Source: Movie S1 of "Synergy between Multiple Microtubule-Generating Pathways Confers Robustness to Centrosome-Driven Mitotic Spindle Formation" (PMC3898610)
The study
The authors film live syncytial blastoderm embryos of Drosophila, in which many nuclei divide at the same time in a shared cytoplasm, and ask which sources supply the microtubules of the mitotic spindle. Elsewhere they use mutants, antibody injection and cold treatment.

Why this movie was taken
It is the baseline, with embryos that were not injected, cold-treated or mutant for spindle genes. Two separate embryos are shown side by side. Left: α-Tubulin-GFP (green, microtubules) and Histone-RFP (red/orange, DNA). Right: EB1-GFP alone (greyscale), a protein that marks the growing plus ends of microtubules. Spinning disc confocal, 60× objective, about 22°C; the methods describe five-slice stacks, analysed as maximum projections. Each panel is 72.78 µm wide and high. Filming covers one mitosis, starting around nuclear envelope breakdown. The printed clock runs from 00:00 to 03:52, read as min:s (the unit is not printed).

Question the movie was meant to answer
Where and when do microtubules appear and grow as the spindles form, relative to the DNA and the centrosomes?

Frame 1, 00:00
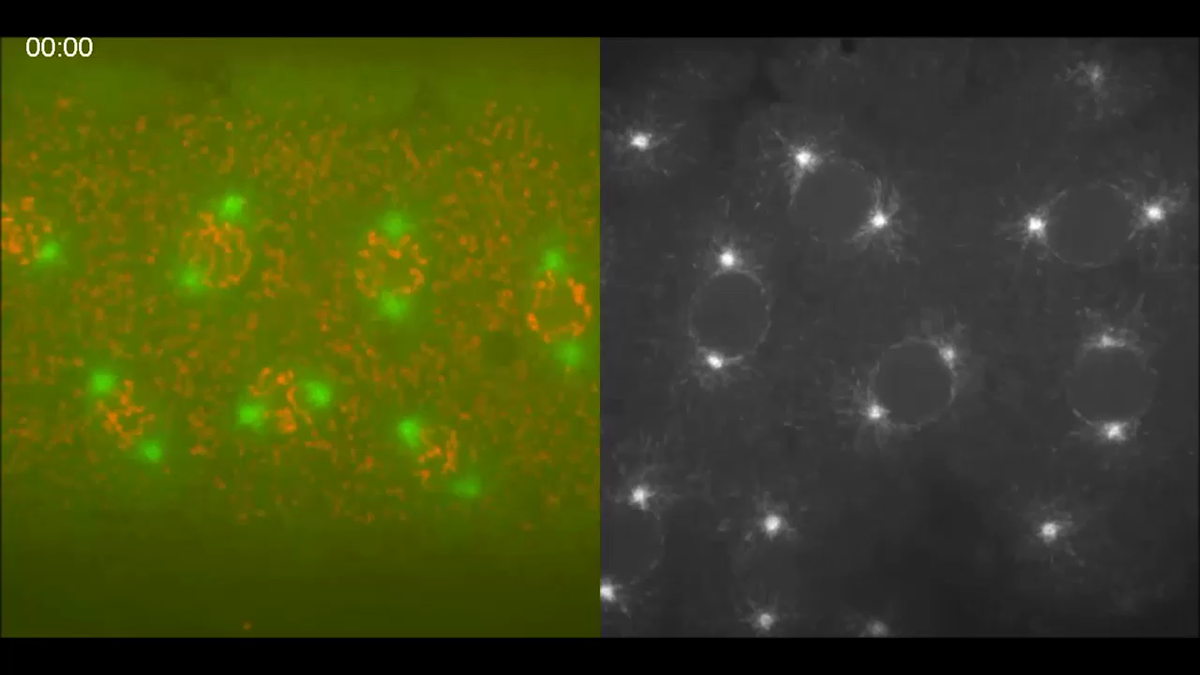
These embryos are syncytial: nuclei share one cytoplasm and divide nearly together, without cell membranes between them. Each nucleus must build a bipolar spindle within minutes, using maternally stored tubulin. From other work, microtubules can come from centrosomes, where γ-tubulin complexes nucleate them, from around the chromatin, and from the sides of existing microtubules through augmin. The movie asks which places show growth, and when, in unperturbed embryos; α-Tubulin-GFP reports polymer mass and EB1-GFP the growing plus ends.

At this moment the nuclei are probably passing through envelope breakdown. Histone-RFP shows chromosomes condensed into separate threads, still spread through a round nuclear territory. The centrosomes have already separated, with pairs on roughly opposite sides of most nuclei, so the spindle axis is largely set before a spindle exists. Microtubule growth is overwhelmingly centrosomal: EB1 is concentrated in asters, whose plus ends radiate into the cytoplasm and skirt the nuclear surface, outlining a thin rim. The nuclear interiors, about 10 µm across, contain no EB1 streaks, and tubulin forms no fibres among the chromosomes. Diffuse EB1 and tubulin inside the nuclei are nevertheless as bright as in the cytoplasm or slightly brighter, whereas earlier nuclei in other embryos from this study are dark in both. Soluble protein has therefore probably begun to enter while microtubules are still kept out, although stack projection limits this reading. Two different embryos are shown, so their timing may not match exactly.

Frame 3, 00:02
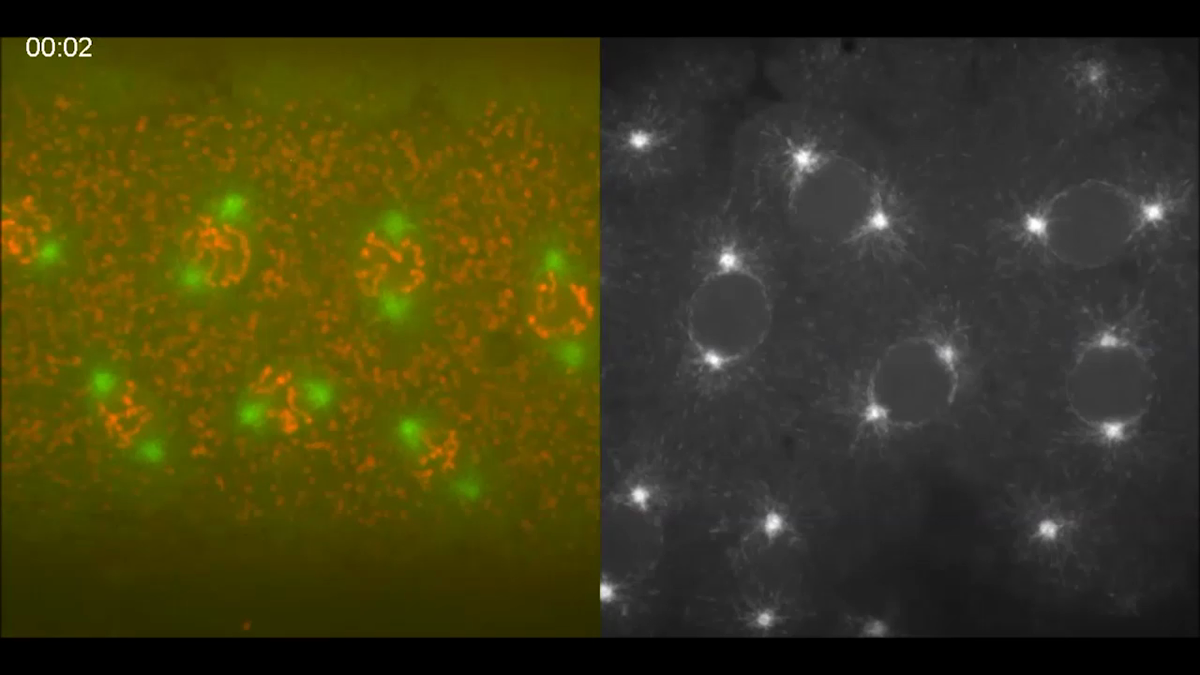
Microtubule plus ends show the clearest change over these two seconds. EB1 streaks around each centrosome have rearranged while the asters themselves stay in place, as expected if individual ends keep growing, stopping and being replaced. EB1 comets elsewhere typically advance a few tenths of a micrometre per second, so two seconds is enough to redraw the pattern without enlarging the aster.

Some plus ends still run along the nuclear surface, and none are seen inside the round nuclear interiors, so whatever remains of the envelope probably still blocks microtubules even if soluble protein passes it. In the tubulin embryo, the chromosomes may be starting to move: Histone-RFP threads in the clearest nuclei lie slightly closer to the equator, their spread along the spindle axis down by roughly a tenth while their width across it is unchanged. No tubulin fibres are resolved among them, so capture is not shown. The fall in the tubulin background is uniform across that embryo, so it gives no evidence of depolymerisation. Growth still comes from the centrosomes, with no chromatin-associated source visible yet.

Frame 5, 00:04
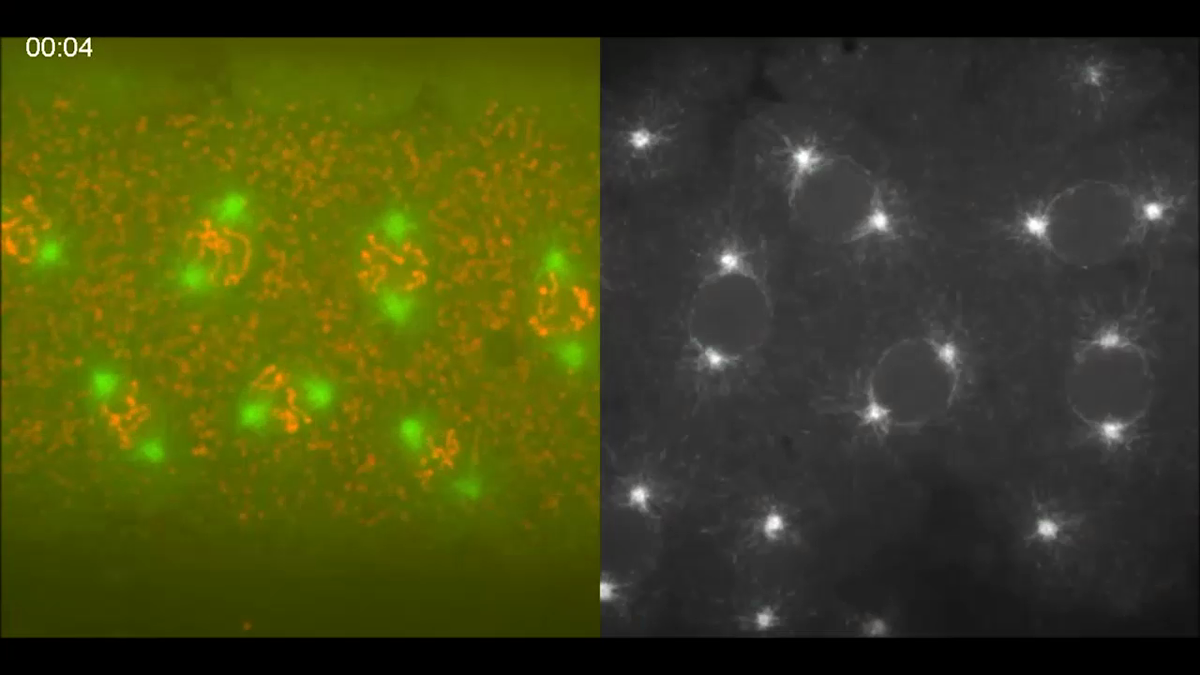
The two embryos are now visibly out of step: the tubulin embryo is entering prometaphase while the EB1 embryo still keeps its nuclear interiors free of growing ends. In the tubulin embryo the chromosomes are moving toward the equator. Over four seconds the Histone-RFP threads have drawn in along the spindle axis by about 15–25% without narrowing across it, while specks in the cytoplasm nearby show no comparable change. Tubulin-GFP is gaining on the cytoplasm both beside the centrosomes and within the nuclear territory, beyond the general brightening of that embryo, so tubulin is probably accumulating there, although no fibres are resolved among the chromosomes. Early capture by unresolved microtubules could explain the movement.

In the EB1 embryo the asters keep exchanging their growing ends. EB1 streaks fan out from the same centrosomes in a new arrangement, and a prominent arc of plus ends along one side of the central nucleus has weakened, which suggests that microtubules skirting the envelope are short-lived tracks and not a stable cage.

The small Histone-RFP-channel specks between nuclei lie outside the nuclear territories and are unlikely to be chromosomes. They may be autofluorescent organelles or maternal histone stores, which other work places on lipid droplets (PMC6089599); this movie cannot distinguish them.

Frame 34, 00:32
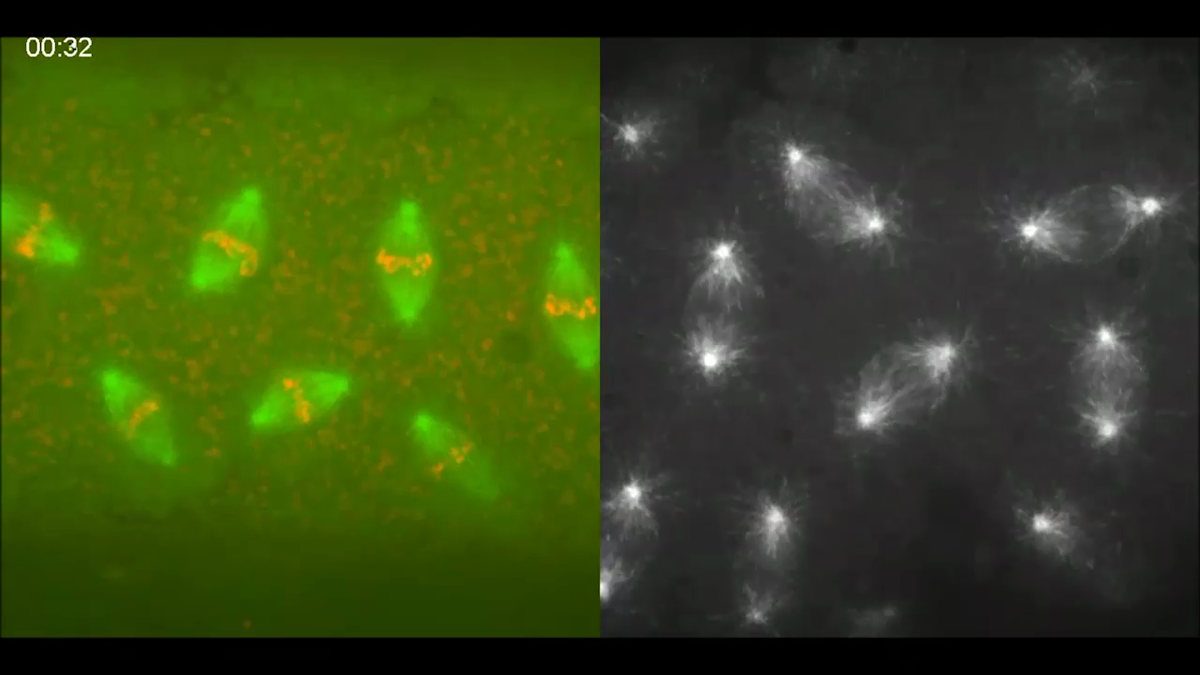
The envelope has opened to microtubules and both embryos are building spindles, with the tubulin embryo ahead. There, tubulin cones reach inward from the two centrosomes by about 00:08–00:14 and make bipolar spindles by 00:22. Histone-RFP goes from scattered threads to a band across the middle by about 00:20, so chromosomes are probably being captured and moved toward the equator. The most clearly tracked spindle also lengthens from about 10 to 13 µm, probably through motor-driven pole separation.

In the EB1 embryo, plus ends begin to bulge into the nuclear interior beside the centrosomes from about 00:12. They cross to the middle by about 00:22–00:26 in the earliest nuclei, later in others, while the lateral rim persists, most clearly in one lagging nucleus whose centre is still nearly empty. This fits the semi-open mitosis described in fly embryos, in which the envelope breaks down fully only at the poles (PMC4659922). A few micrometres in about ten seconds suits ordinary plus-end growth. No separate chromatin-centred focus precedes this invasion, although a few isolated EB1 spots appear inside the lagging nucleus, and augmin or chromatin nucleation could be adding microtubules within the dense spindle.

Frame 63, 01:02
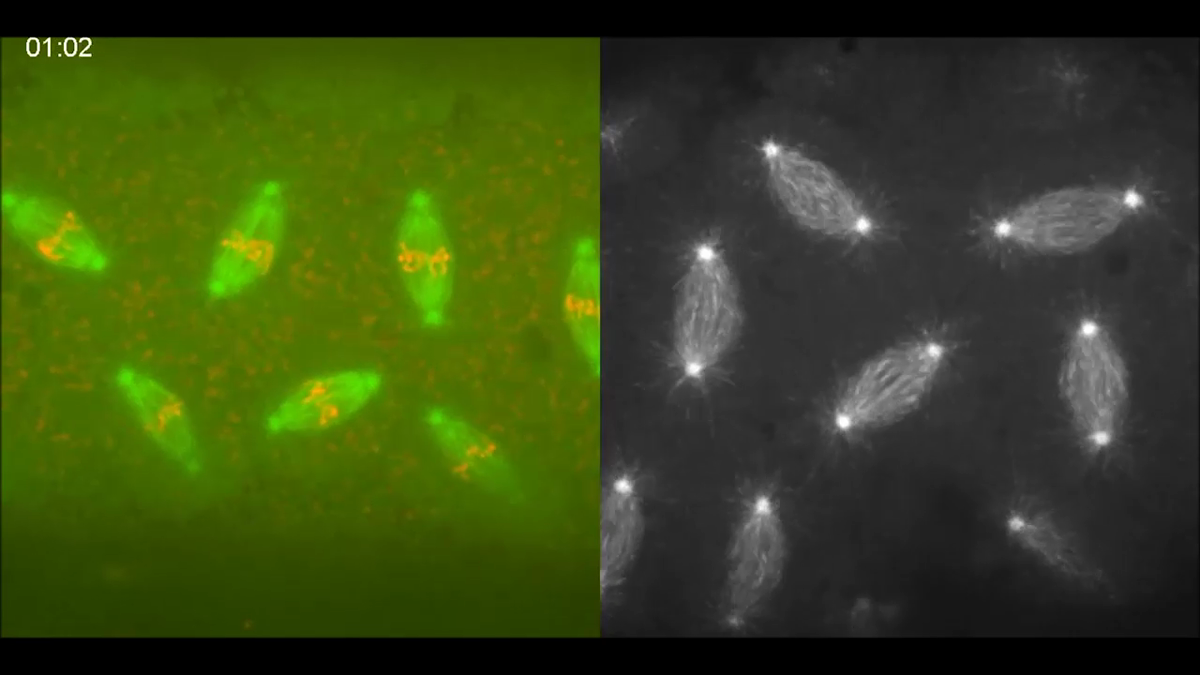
Both embryos have moved from separate polar cones to continuous spindles, and EB1 growth has shifted from asters to spindle bodies. In the lagging nucleus, the central gap fills from both poles by about 00:42. By 00:52 most spindles carry plus ends along their whole length, while astral streaks thin and shorten, leaving compact centrosomes. Mitotic kinases probably favour short astral microtubules, while chromatin-derived signals and bundling favour those inside.

Such widespread plus ends are hard to explain by a few long centrosomal microtubules, and fit branching by augmin. However, EB1 does not show where each microtubule began, so dense centrosomal growth remains possible.

Most clearly tracked spindles lengthen by roughly 1–2.5 µm, probably through sliding of antiparallel microtubules, perhaps with dynein pulling on asters. Histone-RFP remains in loose, uneven equatorial bands with some chromosomes off the plane, so alignment is incomplete and no sister chromatids have separated: late prometaphase approaching metaphase.

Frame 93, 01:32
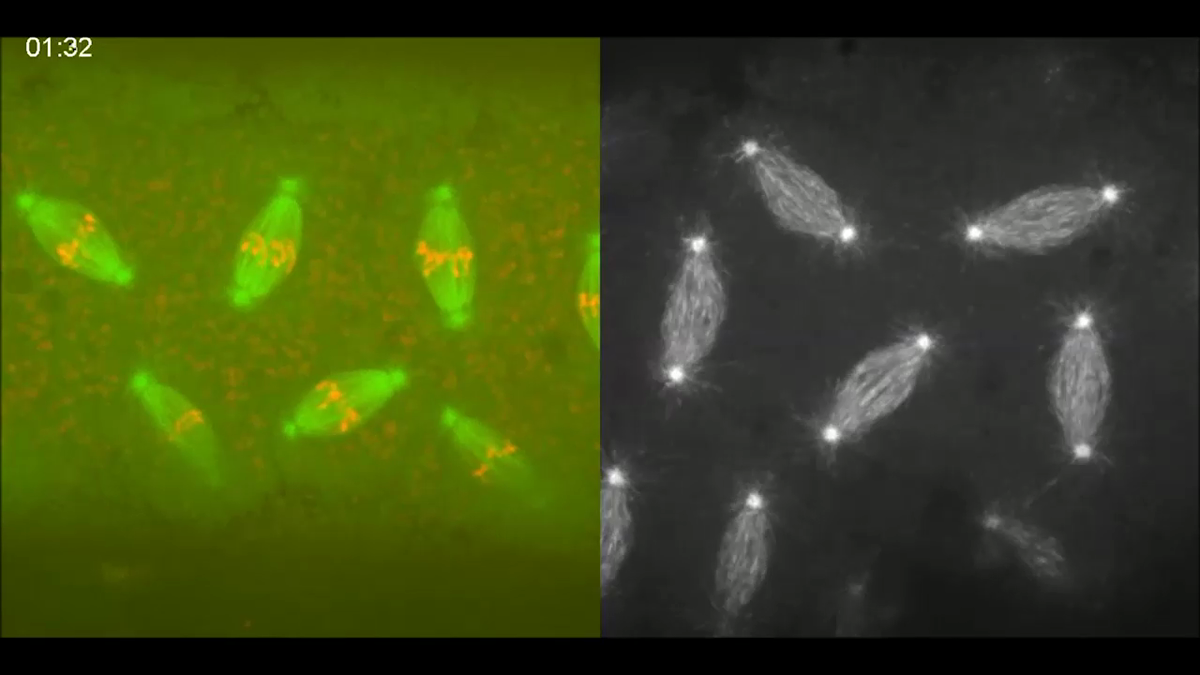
The spindles are still maturing in late prometaphase, close to metaphase: they lengthen while their chromosomes stay near the equator. Poles move apart by roughly 1–1.5 µm in the tubulin embryo and 1–2.5 µm in the EB1 embryo, gradually across the 30 seconds. Whole spindles also drift with their surroundings, but drift cannot explain this separation. Antiparallel sliding by kinesin-5 is a likely driver. New tubulin must also fill the longer spindle, and EB1 streaks remain dense from pole to equator, so growth continues throughout its body; continued augmin branching would explain this, though the movie cannot show it.

Tubulin now resolves into clearer longitudinal bundles, some ending near Histone-RFP, probably including kinetochore fibres. At several poles the centrosome stands out as a knob beyond the spindle body, so many spindle fibres probably end short of it. Chromosomes remain looped and uneven, with no sister separation. Anaphase has therefore not begun, and this elongation is not anaphase B.

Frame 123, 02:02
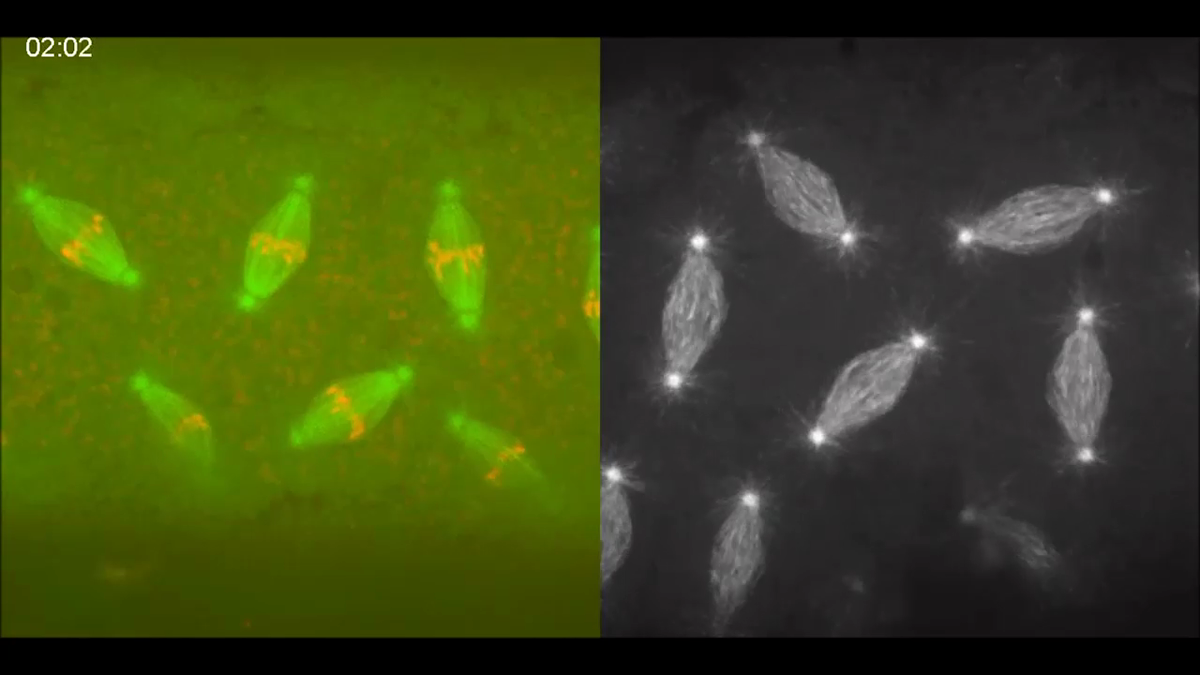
The spindles are settling toward metaphase: chromosomes are being gathered into tighter plates and pole separation is slowing, at least in the EB1 embryo. Pole-to-pole length there grows by about 0.5–1.2 µm, against 1–2.5 µm in the previous interval; the tubulin embryo adds roughly 0.5–1.5 µm. In fly embryos, metaphase length is held when outward sliding is balanced by subunit loss at the poles, so these spindles are probably nearing that balance.

In several spindles Histone-RFP contracts from loose loops into a narrower equatorial band, most clearly in the upper middle one, while others stay uneven. Kinetochore attachments are probably still being balanced, and no sister sets have separated.

EB1 streaks still fill the spindle bodies, so a nearly stable outline hides constant microtubule turnover. Short astral streaks also keep being replaced, with no clear lasting expansion. Several centrosomes sit slightly beyond the tapered spindle ends, supporting the idea that many fibres end short of them.

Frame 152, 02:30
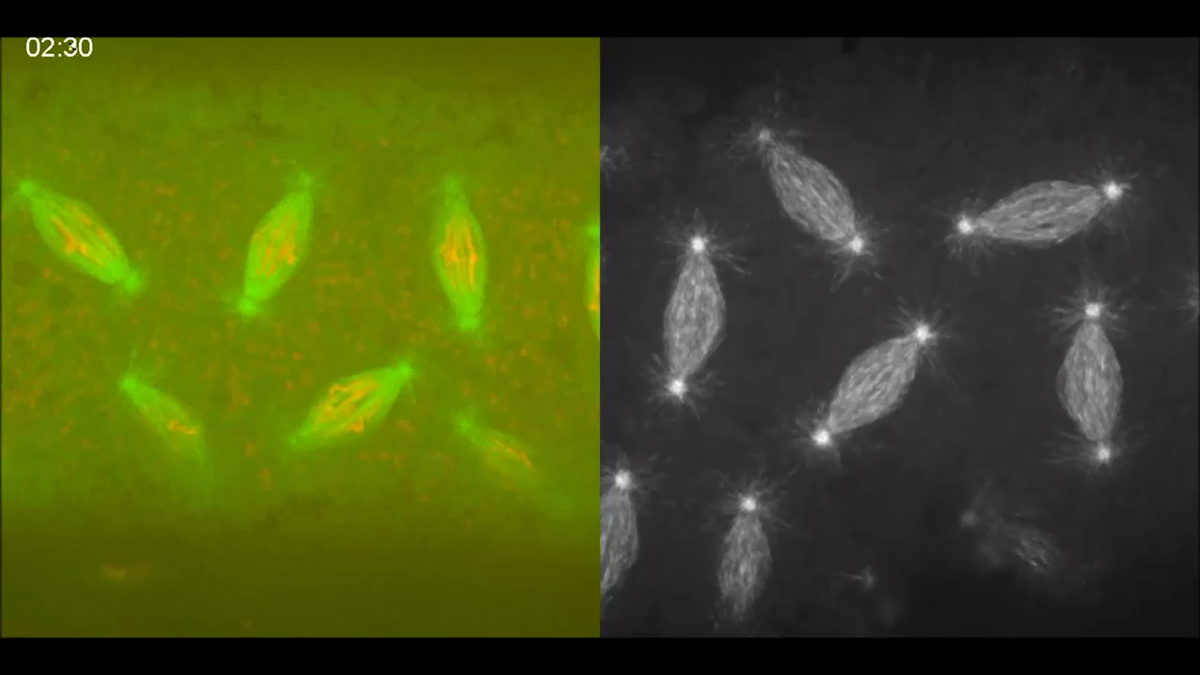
The tubulin embryo has entered anaphase: sister chromatids are moving poleward. Histone-RFP bands loosen only slightly from about 02:16, then stretch sharply along the spindle axis from about 02:24. By 02:30 several spindles hold long axial streaks, probably chromosome arms trailing behind their kinetochores, although two fully separate sets are not yet resolved. The spindles change nearly together, as expected if the shared cytoplasm activates APC/C and separase cleaves cohesin almost simultaneously.

Chromatin spreads by a few micrometres while the poles separate by only about 1 µm, so this is mainly anaphase A: kinetochore fibres shorten, with flux and depolymerisation at kinetochores the likely mechanisms.

In the EB1 embryo, astral streaks stay short through most of this interval. A few longer ones come and go from about 02:12, and only at the end, by about 02:28–02:30, is there a slight general increase. Falling Cdk1 activity could be starting to let astral microtubules grow longer, though without a DNA marker anaphase there is inferred. EB1 still fills the spindle bodies without a distinct midzone, so microtubule growth continues there as well as at the centrosomes.

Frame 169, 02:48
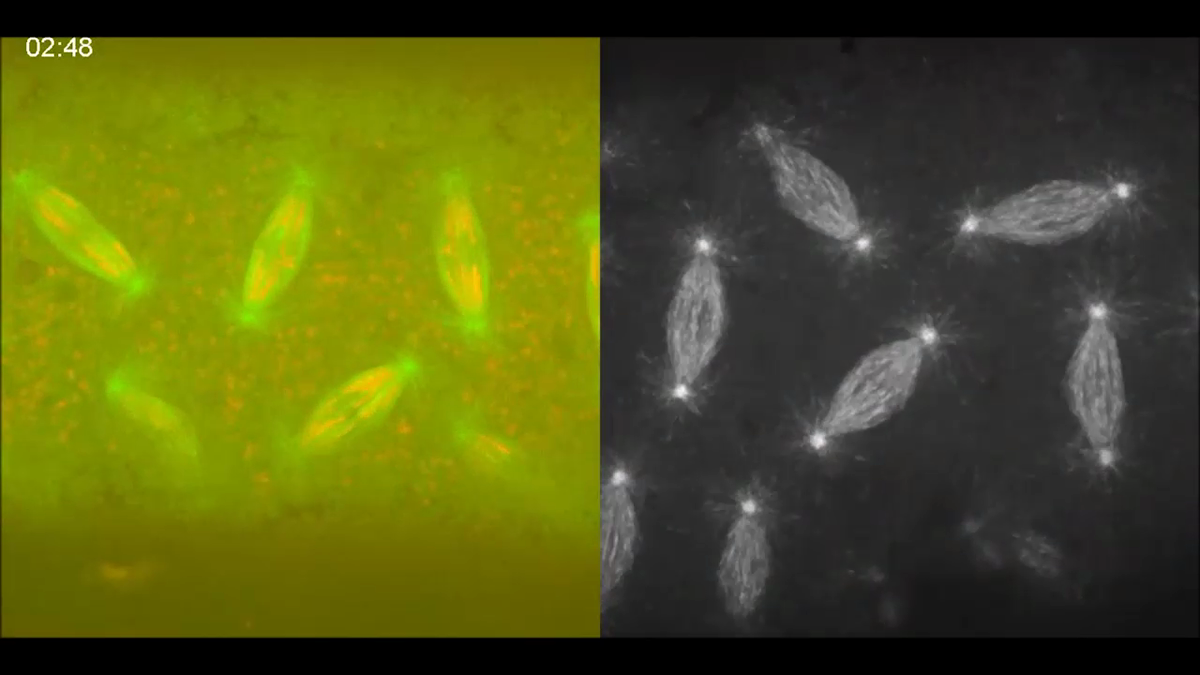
Anaphase A has carried much of the chromatin into the two spindle halves in the tubulin embryo. Looped arms straighten along the spindle axis by about 02:40. By 02:42–02:48 Histone-RFP extends close to both poles and thins at the equator, most clearly in the upper middle and upper right spindles. The remaining axial streaks are probably long arms trailing behind kinetochores, so the sister sets are separating but not everywhere clear of each other.

The centres of the two chromatin masses move from about 2.5 to 8 µm apart in 18 seconds, roughly 0.15 µm/s for each set and close to the 0.1 µm/s reported for fly embryos (PMC3080273), while the poles separate by only about 1 µm. Most chromatid movement therefore comes from shortening kinetochore fibres, and a distinct anaphase B is not yet evident.

In the EB1 embryo, poles separate by up to about 1 µm. Plus ends still fill the spindle bodies, although their signal begins to fade at the equator, with lengthwise dark gaps that could be chromatin or spaces between bundles. Astral streaks become longer and more numerous, consistent with falling Cdk1 activity. No EB1-rich midzone has formed.

